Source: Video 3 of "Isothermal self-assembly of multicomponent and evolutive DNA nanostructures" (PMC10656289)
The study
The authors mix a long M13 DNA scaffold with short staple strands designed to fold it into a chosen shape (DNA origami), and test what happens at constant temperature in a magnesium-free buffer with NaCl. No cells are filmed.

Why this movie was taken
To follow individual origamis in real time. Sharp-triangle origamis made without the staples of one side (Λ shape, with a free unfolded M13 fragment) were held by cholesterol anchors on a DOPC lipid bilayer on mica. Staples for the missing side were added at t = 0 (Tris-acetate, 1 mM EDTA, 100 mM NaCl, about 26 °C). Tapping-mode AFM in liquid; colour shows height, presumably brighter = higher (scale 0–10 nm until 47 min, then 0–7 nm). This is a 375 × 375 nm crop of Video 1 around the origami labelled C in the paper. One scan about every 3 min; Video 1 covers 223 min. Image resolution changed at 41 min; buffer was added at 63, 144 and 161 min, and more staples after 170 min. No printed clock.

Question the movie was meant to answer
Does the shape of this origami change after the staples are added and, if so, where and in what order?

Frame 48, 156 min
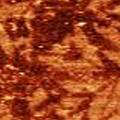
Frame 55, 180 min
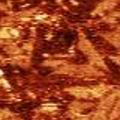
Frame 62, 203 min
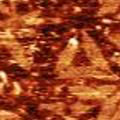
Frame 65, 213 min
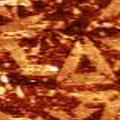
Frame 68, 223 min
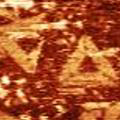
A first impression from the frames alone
The partial side lets go of the upright side before correct completion. Frames: after many scans with a band reaching the upright side, a dark slit separates them at 176 min and the gap is open at 180 min. It stays open near the tip until 200 min, and the full side is present at 203 min. Inference: the earlier attachment may have been a kinetic trap, and unbinding may have cleared the way for correct folding, as expected if staples exchange at constant temperature. Confounders: staples were added after 170 min, so the loosening could be displacement by fresh staples, handling disturbance or tip force.

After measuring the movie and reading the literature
A half-folded DNA side opens before finishing
In one of three closely followed DNA triangles, the half-built third side was joined to the opposite side for over an hour, came apart about 173-180 minutes in, stayed apart for about 20-25 minutes, and was then replaced by a complete side within one scan; why is not known.

In one of the three origamis followed closely (C), the partly built third side came away from the upright side before the finished side appeared. Neither B nor D repeats this, and five further triangles show no clear opening by eye. Cause is untested: there is no buffer-only addition at this stage, no unscanned area, and the experiment was done once.

What is seen: with scans aligned on the stable sides, a short arm joins the upright side above the central hole in frames 32-53. I measured how high one must climb to pass from the hole through that junction to the background (0 = hole, 1 = origami). Window medians were 0.75-0.89 in frames 32-53, 0.42 and 0.39 in 54-57 and 58-61, and 0.94 in 62-66. Loss starts about frame 53, 173 min. C's intact upright side and B's finished seam do not fall over these scans.

Several results limit this. A simple brightness box found no change, and the gate measure was adopted afterwards. The gate on B dipped as low as 0.29 in isolated early scans, so the case rests on eight consecutive low scans and on the images. The hole was never fully shut on its left, and total material did not change when the junction opened: a short upper contact was lost, not the whole partial side.

A full side is present one scan later, at frame 62, though its seam closes fully only by 64. The upright side stayed within one or two pixels of where neighbours predict, favouring the same molecule, but the base match is weak and ready-folded triangles land from solution, so replacement is not excluded.

The order is shown; 'trap' and 'cleared the way' are not. Staples were added after 170 min, just before the opening. Tip damage is also possible, as tips can break strong bonds on similar triangles; field coverage falls, but only after frame 56, and liquid additions at 144 and 161 min did not open the junction.

The paper says in general that the system escapes kinetic traps by staple exchange, and describes C as folding from inside to outside. Figure 4c jumps from 149 to 237 min, so the open interval is absent. Simulations already allow misbound strands to dissociate so that folding can finish. What remains is one imaged backward step omitted from the published route for C, of unknown cause.

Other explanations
1) Fresh staples (added after 170 min) displaced or completed a poorly stapled junction. For: onset about 173 min. Against: D gained attachment over the same scans (closed by 57, by eye). As trigger about 45%; not separable from spontaneous exchange. 2) Tip force or handling. For: continuous tapping; tips can break streptavidin-biotin on triangle origamis (PMC7496922); field coverage falls from about 0.46 (frames 50-56) to 0.36 (68). Against: that fall starts after 56, later than the opening; B's seam and C's upright side do not open; additions at 144 and 161 min did not open this junction (the one at 63 min came before it formed and says nothing). As trigger about 25%. 3) Replacement by a triangle folded in solution between 61 and 62. For: the paper says such triangles land; completion is abrupt; base strip vanishes at once; base match is 0.52 (61-62) and 0.47 with an odd shift (1,6) for 61-63. Against: upright side keeps position and orientation to 1-2 px. About 20%. 4) Poor imaging in 48-53: cannot explain the loss, because the earlier well-contrasted scans are closed and 54-61 have better contrast; it blurs the onset. 5) Arm was bound debris or another strand rather than new-side DNA: about 15%.

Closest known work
Nearest opened: PMC11001925 (passages), simulations of origami folding with reversible binding so that 'misbound species' can dissociate for folding to complete; same principle, but simulated. PMC10656289 (source, opened): general trap-escape claim, same molecule, no report of this step. What is left as new: one imaged case of release and later completion, cause unknown. PMC7496922 (opened): tip-induced rupture on triangle origamis, the artefact precedent. PMC12696799 (opened, passages): bulk kinetics, traps inferred. PMC12895221 (opened, passages): isothermal folding, population AFM. PMC9479157 (opened; search terms gave no match): nucleation barriers by abstract. Abstracts only: PMC6299139, PMC4560778, PMC9268156. Open papers only, 8 searches.

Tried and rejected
Mean brightness of a junction box: no difference (p = 0.47), confounded by a bright particle beside the junction. It was replaced after that null result by the saddle-height gate, so the gate was not chosen in advance; its corridor was drawn from the window averages. Matching the crop to Video 1 at native scale failed; it works at 0.64. Base left edge by threshold was too noisy. Material totals after frame 62 include a bright particle and a neighbour, so no mass balance is claimed for completion. Coverage by Otsu threshold is coarse.

